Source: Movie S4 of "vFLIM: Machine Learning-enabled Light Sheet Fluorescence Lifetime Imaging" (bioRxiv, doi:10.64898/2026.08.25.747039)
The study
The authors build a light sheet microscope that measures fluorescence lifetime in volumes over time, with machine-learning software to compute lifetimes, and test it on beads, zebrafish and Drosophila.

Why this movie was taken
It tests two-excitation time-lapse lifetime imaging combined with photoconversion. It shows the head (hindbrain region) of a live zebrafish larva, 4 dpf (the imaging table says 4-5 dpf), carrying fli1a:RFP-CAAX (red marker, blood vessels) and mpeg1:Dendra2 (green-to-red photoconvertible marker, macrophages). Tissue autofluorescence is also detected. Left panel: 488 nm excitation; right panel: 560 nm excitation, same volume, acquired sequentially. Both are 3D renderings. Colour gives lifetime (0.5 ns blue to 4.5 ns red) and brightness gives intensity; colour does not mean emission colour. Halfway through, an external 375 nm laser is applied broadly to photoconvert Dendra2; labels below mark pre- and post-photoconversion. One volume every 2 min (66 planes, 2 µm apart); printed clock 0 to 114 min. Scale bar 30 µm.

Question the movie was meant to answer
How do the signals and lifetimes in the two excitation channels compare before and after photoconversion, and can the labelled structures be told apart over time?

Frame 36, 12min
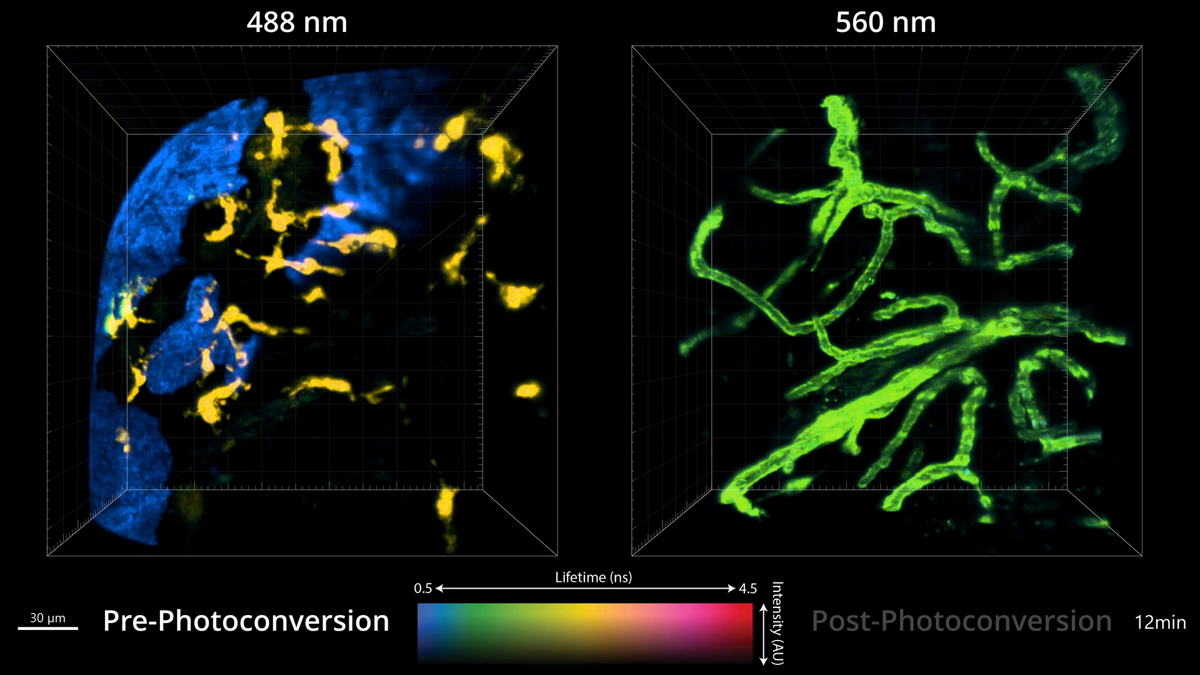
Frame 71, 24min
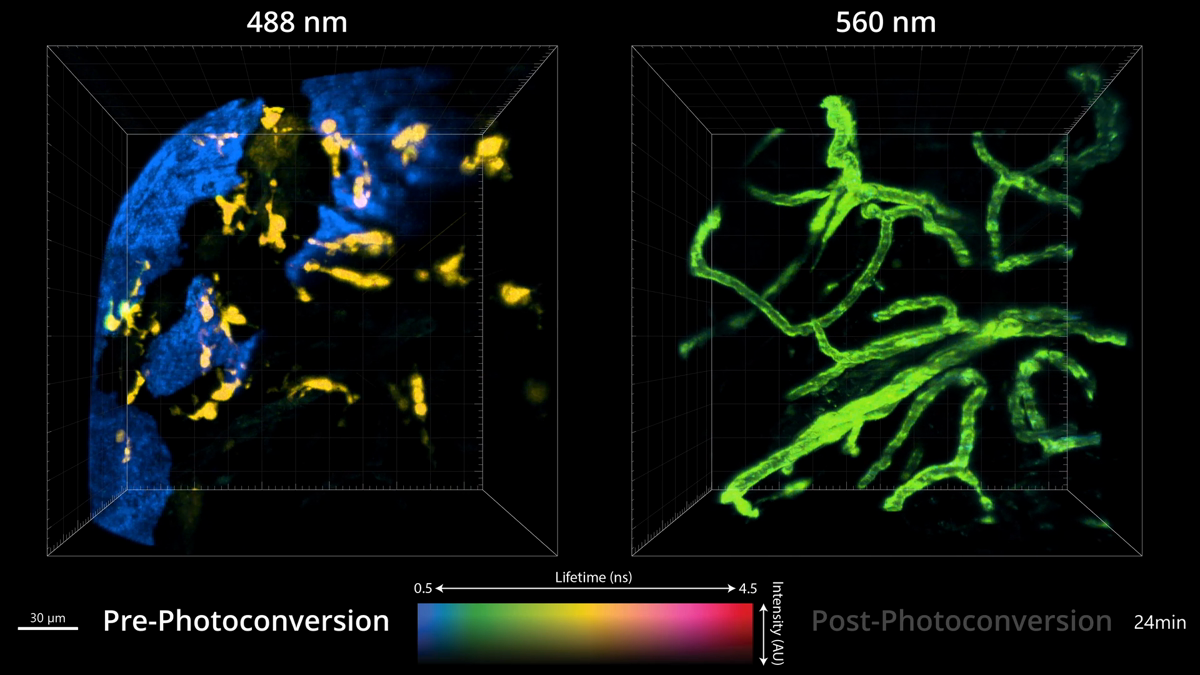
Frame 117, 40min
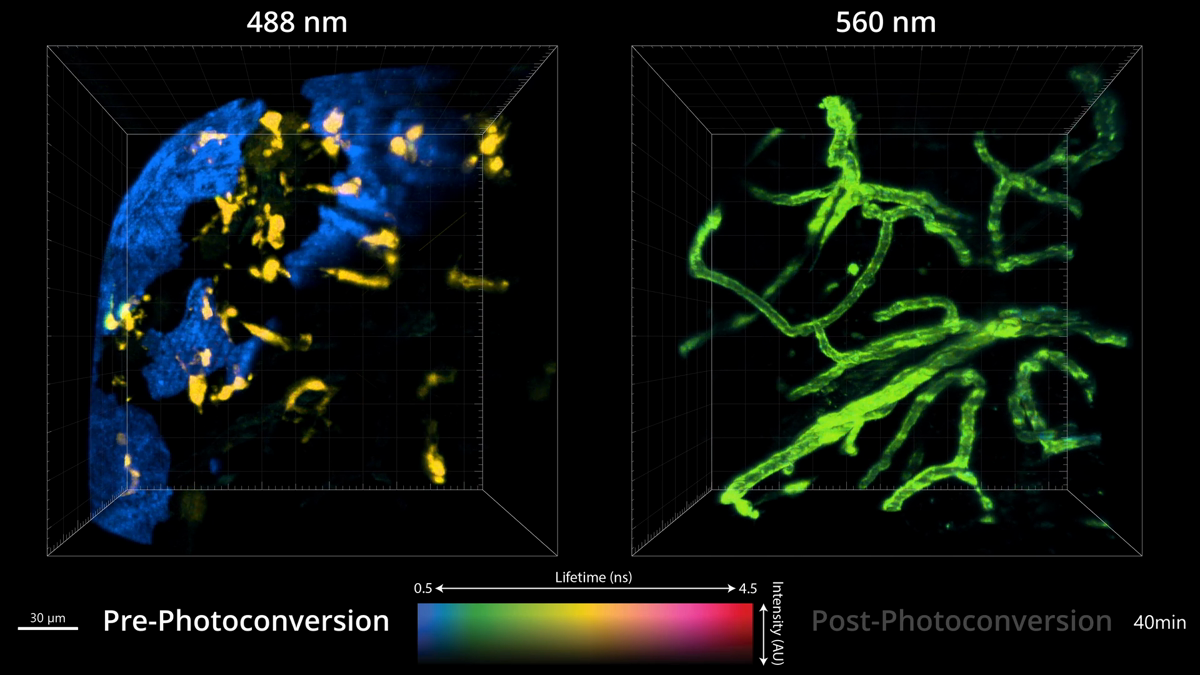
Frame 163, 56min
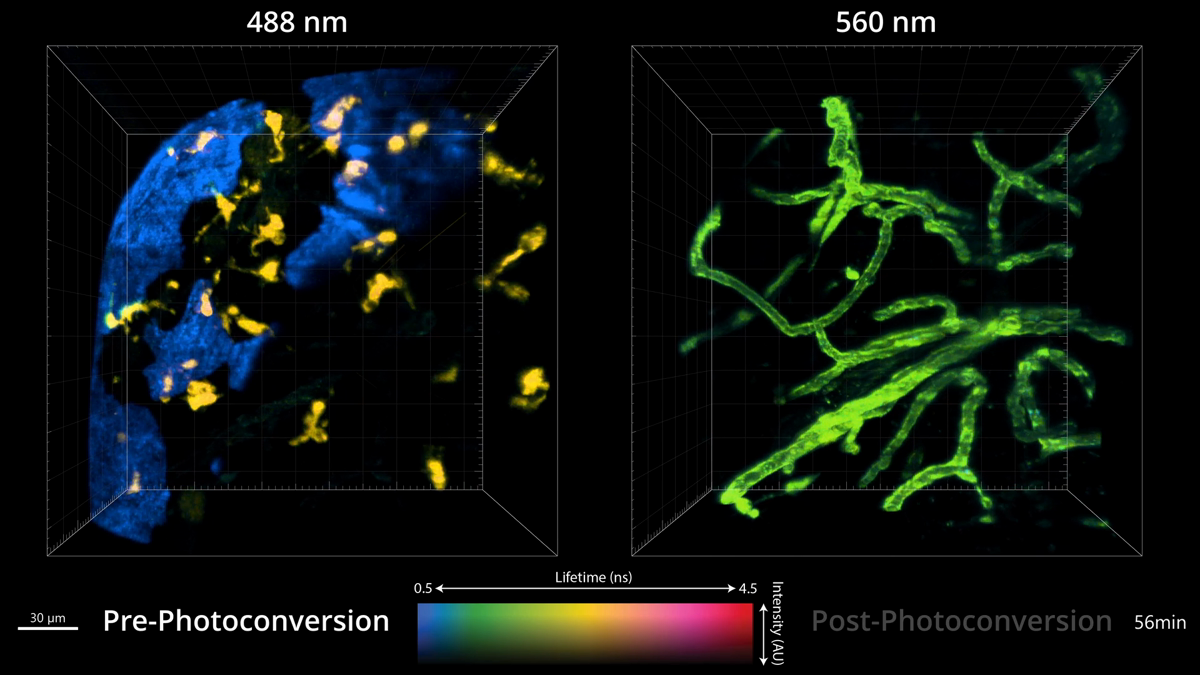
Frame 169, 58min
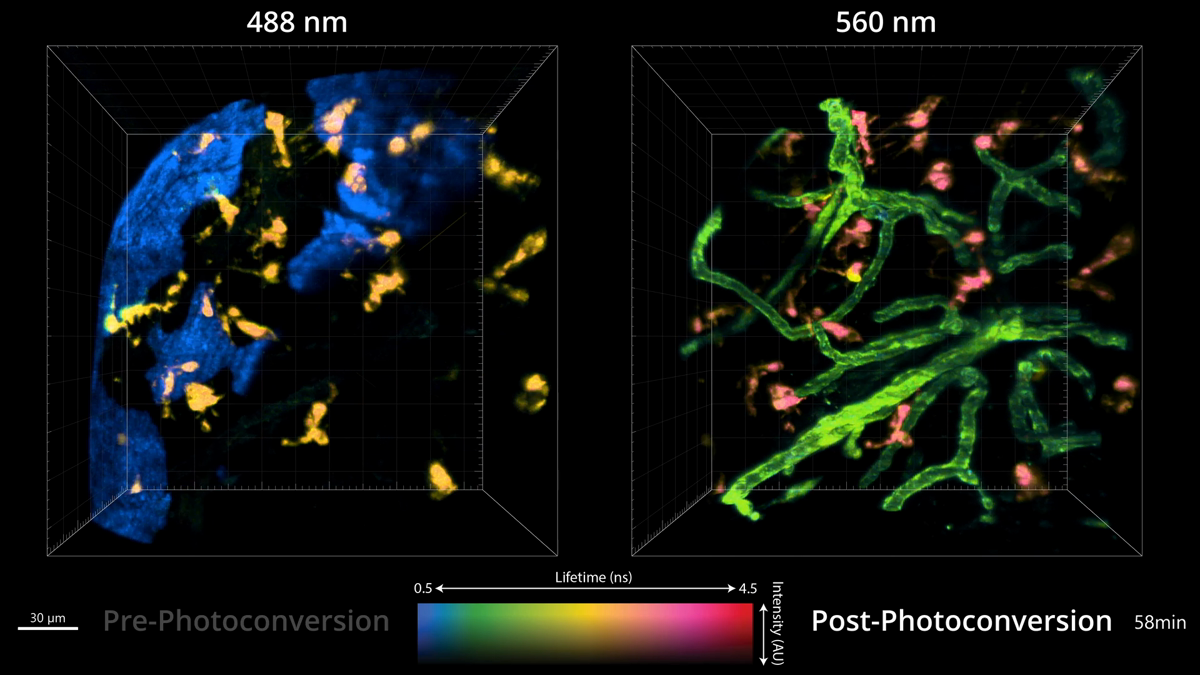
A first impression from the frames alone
Spot-bearing macrophage is tethered to a vessel wall by a vessel-lifetime strand, then appears on the other side within one volume. Seen: at about 20-34 min the cell points at the thin vessel and a fine 560 nm strand of vessel-like lifetime links them. Between 34 and 36 min the cell is lost from that side, and a compact cell with a bright 560 nm spot lies roughly 20 µm away across the vessel. Inference: the macrophage may nibble or pull endothelial membrane (trogocytosis), or squeeze over, under or through the vessel with its cargo in the leading process. The movie has no intermediate volume, so the route is unknown.

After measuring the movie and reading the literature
Loaded macrophage passes a brain vessel, cargo first
In one live zebrafish head, one immune cell carrying red, vessel-like material sent that cargo ahead towards a thin blood vessel, stayed beside it for about 12 minutes, and then shifted to the other side within a few minutes; the material was on board before this contact, so the strand need not be a piece pulled off the vessel.

The route past the vessel and contact with its wall cannot be tested here: the movie is a single-view rendering without slices. What follows concerns one cell, one crossing, in one fish.

A macrophage carries a bright red-channel inclusion with the lifetime colour of the labelled vessels. It is the only persistent off-vessel spot of this kind, seen in 8 of 8 sampled volumes. At the start it overlaps the macrophage body; over 20 minutes it moves to the front and leads the cell towards a thin curved vessel. From 22 to 32 minutes a strand about 6 µm long links cell tip and vessel edge. At 34 minutes macrophage signal is on both sides of the vessel; at 36 and 38 minutes body and bright cargo are on the far side. The reader's description is right, except that an intermediate volume exists. Static vessels do not jump.

Membrane nibbling at this contact is not supported, though a small amount is possible. The cargo was there before the contact. Cargo relative to body is 0.286 ± 0.054 before and 0.283 ± 0.042 after, but other thresholds give after/before values from about 0.70 to 1.18, and both signals are about 1.7 times higher after the crossing. With the body masked, macrophage signal along the strand exceeds a matched control in 6 of 6 volumes from 24 to 34 minutes. At 22 minutes it does not, and the same place reads as high at 48 minutes without a strand. I therefore infer, with moderate confidence, that the strand is at least partly cargo inside the macrophage's leading process, and not an endothelial tether.

Passage over or under the vessel is also inferred. Between 22 and 34 minutes the projections of body and cargo shrink, and the vessel area shows no matching gain. A compact cargo in front of the vessel would have been seen; elongation in depth, a position behind the vessel, or attenuation remain open. A second cell is less likely, because loss and gain coincide and the cargo returns with the body.

The source text does not report the event. Figure 4a shows the loaded cell only after crossing, without comment. Nearest is PMC6031709, where brain microglia engulf dying endothelial cells; related macrophage-vessel contacts are known. What is left as new is the order of events in one cell. Reslicing the raw stack at 20-40 minutes would decide the route; strand voxels without Dendra2 would reopen the tether reading.

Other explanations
1. Endothelial tether or trogocytosis (about 15%). FOR: vessel-like hue; strand ends at a small vessel bump; no Dendra2 excess at 22 min; absolute cargo signal is higher after. AGAINST: cargo predates this contact; cargo/body shows no consistent rise; Dendra2 excess at 24-34 min; excess signal near the bump from 2-12 min, before the strand. A gain below roughly 20-30% cannot be seen.
2. Through lumen or wall (about 3%). FOR: the projected path crosses the vessel. AGAINST: only that going around is simpler and the vessel stays continuous; not tested.
3. A different cell, or depth overlap only (about 14%). FOR: another macrophage lies above the arrival site; body and cargo projections shrink by about half or more before the crossing. AGAINST: that neighbour stays distinct; loss and gain coincide; the only persistent bright cargo goes and returns with the body.
4. Splice, drift or display artefact (under 3%): static vessels do not jump. Part of the 22-34 min dip may still be end-on viewing or attenuation. A compact 45-pixel cargo added over the vessel raised bright pixels (>200) from 14 to 54; real counts (>190) were 11-28 at 18-34 min. So no compact cargo lay in front of the vessel; where most of it was is unresolved.

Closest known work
Nearest: PMC6031709 (opened, passages): microglia migrate to and engulf apoptotic endothelial cells during vessel pruning in larval zebrafish brain. Same: a phagocyte taking up endothelial material in the larval brain. Different: here uptake preceded filming, and the carrier then passes another vessel.
PMC6028026 (opened, passages): zebrafish wound macrophages contain phagocytosed fli:GFP vessel material; mouse wound macrophages hug vessels. Different: wound setting, no cargo-first passage.
PMC5493593 (opened, passages): macrophages contact regressing vessels in zebrafish; it cites Liu et al. 2016 on macrophages pulling ruptured brain vessels together. Different: no rupture or pulling seen here.
PMC12716991 (abstract only): target tension regulates macrophage trogocytosis; precedent for the rival.
Left as new: only the order of events in one cell (cargo ahead, hold, crossing). No paper found describing it, from a search of titles and abstracts of open papers only.

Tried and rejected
Compact cargo in front of the vessel: rejected. Frame splice or drift: rejected. Large cargo gain: not supported, but the limit is only about 20-30%. First strand-box measurement could include the cell body, so it was repeated with the body masked and a distance-matched control; the effect stayed for 24-34 min but vanished at 22 min. Render occlusion test: only 77-186 on-vessel macrophage pixels, mixed result, undecided. Far-side puncta at (858,267) as early cargo: similar signal at 0 and 16 min, not used.

